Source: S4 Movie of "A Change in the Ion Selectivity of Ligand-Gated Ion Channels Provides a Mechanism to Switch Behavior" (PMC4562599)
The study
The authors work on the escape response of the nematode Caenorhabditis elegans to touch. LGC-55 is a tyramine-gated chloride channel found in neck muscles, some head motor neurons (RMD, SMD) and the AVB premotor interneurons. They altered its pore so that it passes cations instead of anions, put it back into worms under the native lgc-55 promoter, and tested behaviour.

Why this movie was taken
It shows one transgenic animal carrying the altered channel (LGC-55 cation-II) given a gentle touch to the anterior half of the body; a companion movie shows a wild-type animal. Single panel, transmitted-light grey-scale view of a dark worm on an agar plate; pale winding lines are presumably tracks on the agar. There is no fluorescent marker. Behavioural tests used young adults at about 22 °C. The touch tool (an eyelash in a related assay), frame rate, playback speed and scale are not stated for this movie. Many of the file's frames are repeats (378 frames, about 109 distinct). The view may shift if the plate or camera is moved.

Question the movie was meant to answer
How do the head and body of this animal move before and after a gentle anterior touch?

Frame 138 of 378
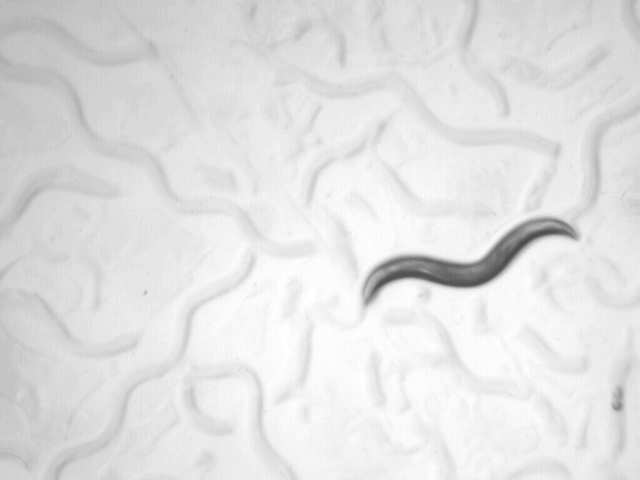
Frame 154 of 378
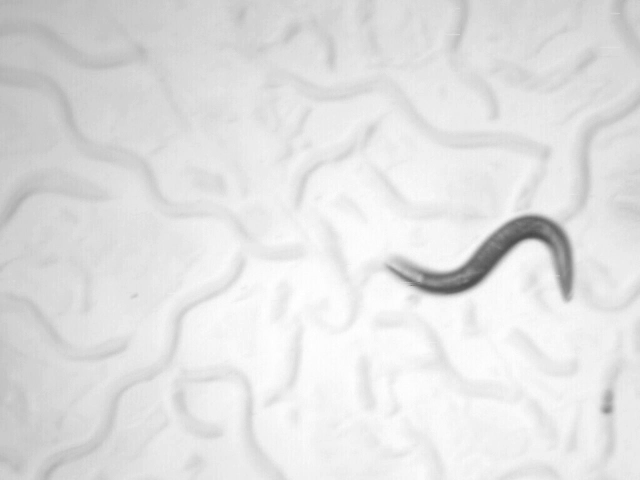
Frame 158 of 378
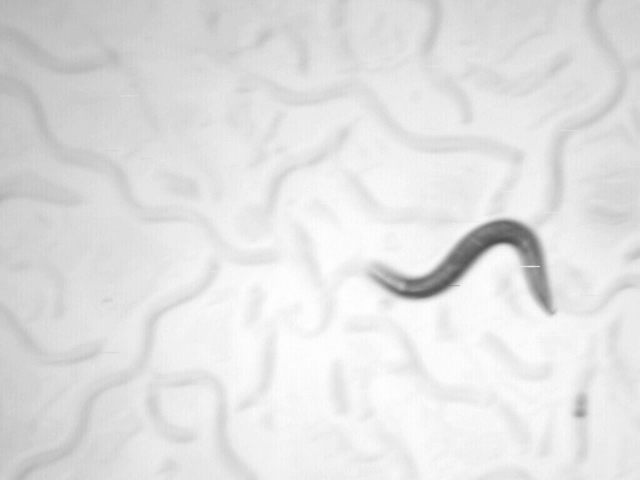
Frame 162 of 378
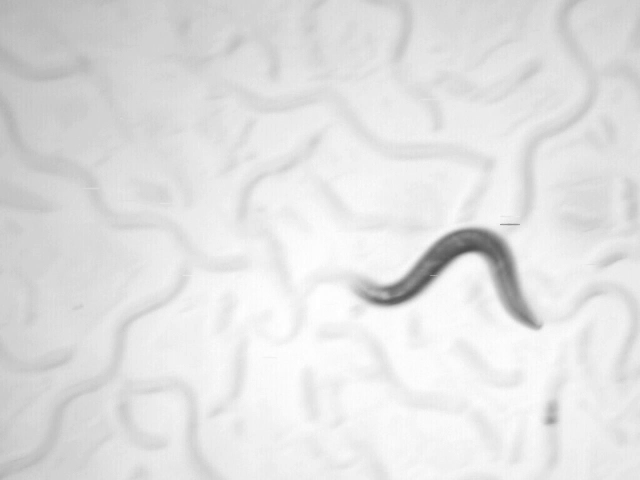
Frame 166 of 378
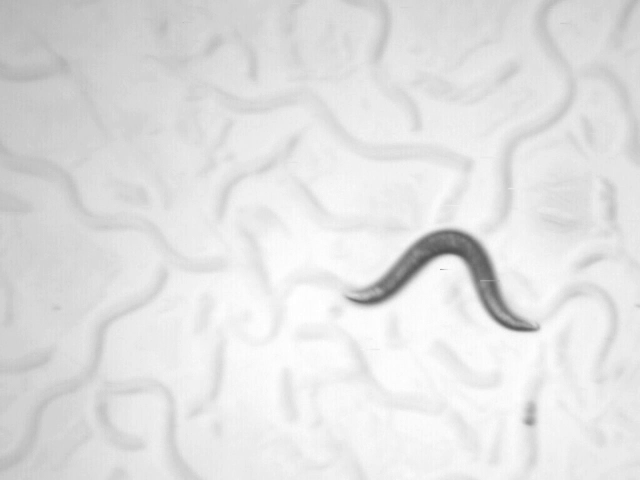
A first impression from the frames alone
The touch-evoked reversal is short and stops abruptly without leading into a turn. Seen: after probable contact the worm backs about 0.6 of a body length, slows sharply by 174 and has stopped by 178-186. Per the notes, the wild-type animal in the companion movie backs about one and a half body lengths without a break. Known: tyramine through LGC-55 normally inhibits AVB, which sustains long reversals. Inference: inverting the sign should make tyramine excite AVB, so the escape command would feed its own termination. The reversal still starts well, so the touch-to-AVA route works and the defect would lie in maintaining backing. A weak or far-forward touch could also give a short reversal.

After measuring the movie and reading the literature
Sign-flipped worm backs briefly, pauses, backs again
In the one movie of a worm with a sign-flipped tyramine channel, a gentle touch makes it back up about half a body length, pause, back a little more and then creep forward, whereas the one filmed normal worm backs about one and a half lengths and turns sharply; the paper itself counts and describes these short, halting reversals.

This movie shows one worm touched once, so it cannot identify a cause. The tests that could (the altered channel in AVB alone, or AVA and AVB imaged together) cannot be run here, and I did not find them in the source passages read.

A nematode touched near the head backs away, and a long reversal often ends in a sharp omega turn. During backing, RIM neurons release tyramine, which opens the chloride channel LGC-55 and quiets AVB, the forward-driving interneuron. This worm's LGC-55 passes cations, so tyramine should excite AVB.

The behaviour is real in 1 of 1 cation touch movies. With plate movement removed, the worm backs 0.56 body lengths by frame 174, moving backward in 11 of 11 steps, and halts within two distinct frames; net movement from 178 to 226 is about zero. In the single wild-type touch movie the worm backs 1.46 body lengths, backward in 76 of 79 steps, then makes an omega turn. A common pause rule finds no pause in the wild-type reversal (0 of 64 windows) but a clear one in the cation worm.

Several measurements narrow the claim. The stop is a pause, since the worm backs another 0.16 body lengths at 226-250. The same worm is also nearly still at the very start, before touch, and twice later, so halting is not special to its reversal. It is shorter for its width than the wild-type worm, so the pair is not matched. The plate was moving in 4 of the 13 pause steps, although fast backing also coincided with larger movements. Touch position is the same in both movies, about 0.20 body lengths behind the nose, but the wild-type touch left a clearer furrow and force is unknown. A deepening head bend at the end leaves a shallow turn possible.

The paper already reports this. Fig 6C gives 1.22 backward bends in cation-II animals, against 3.14 (text) in wild type and 2.45 in the null, 100 animals each. The text describes 'ratchety backward locomotion, often pausing', citing this movie, and gives the AVB explanation. Tyramine-driven forward runs agree with it (Fig 5D). Being below the null supports more than channel loss; AVB as the site remains inferred.

Only the missing turn is not discussed in passages I searched. Donnelly 2013 showed that short touch reversals mostly end in shallow bends, so it is expected. The finding is genuine, but published, plotted and explained.

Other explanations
1) General sluggishness or halting of this worm. FOR: near-still windows at frame 1, 238-268 and 346-378; slow forward movement afterwards; stubbier body. AGAINST: 11 of 11 backing steps are brisk before the stop. About 0.15 for this trial.
2) Weaker touch. FOR: clear agar furrow in S3, fainter in the cation movie; force unknown. AGAINST: contact is at the same place, chord about 0.20 BL behind the nose in both (hand-read points); Fig 6C covers 100 animals. This makes a far-forward touch unlikely, not a weak one. About 0.12.
3) Plate movement. FOR: the view moves from about 154 to 198 with blur at 158-162 and 186-190, overlapping the stop; 4 of 13 pause steps have appreciable movement. AGAINST: 4 steps combine movement over 4 px per frame with fast backing; similar shifts do not halt S3; 9 of 13 pause steps are nearly still. About 0.08.
4) Neck contraction hindering backing. FOR: channel is in neck muscle, necks contract on touch (Fig 6A,B, S4 Fig). AGAINST: does not readily explain long forward runs (Fig 5D). Untested. About 0.1.
5) Tracking artefact: under 0.02; visible by eye and passes the speck check.

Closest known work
Nearest: PMC4562599 (source, opened): same genotype, assay, movie, short and pausing reversal, and AVB explanation. Left over: the absence of an omega turn in this one animal and the two-bout trace, neither a new claim.
PMC3614513 (Donnelly 2013, opened in passages): omega turns become likelier with touch-evoked reversal length; short reversals mostly end in shallow head bends; tyramine-deficient or RIM-ablated animals back less and turn less. Same rule, no cation channel; it predicts the missing turn.
PMC8570696 (eLife 2021, opened in passages): RIM tyramine lengthens reversals, inhibition of AVB through LGC-55 cited; spontaneous reversals and loss of function, not sign switch.
PMC6062986 (abstract opening only; not opened): tyramine and escape omega turns.

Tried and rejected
First registration call failed on a library argument; replaced by plain cross-correlation. Displacement jumps at 90-130 (main) and 176-202 (S3) are tool-merging artefacts and were excluded. Direct comparison over a long gap failed in S3 (208->260, residual 32 px), so stepwise sums were used. Body bends could not be counted reliably from curvature crossings, so my BL figures are not directly convertible to the paper's bends. Speed comparison rejected: time bases unstated. The idea that pausing is confined to the reversal was tested and rejected.

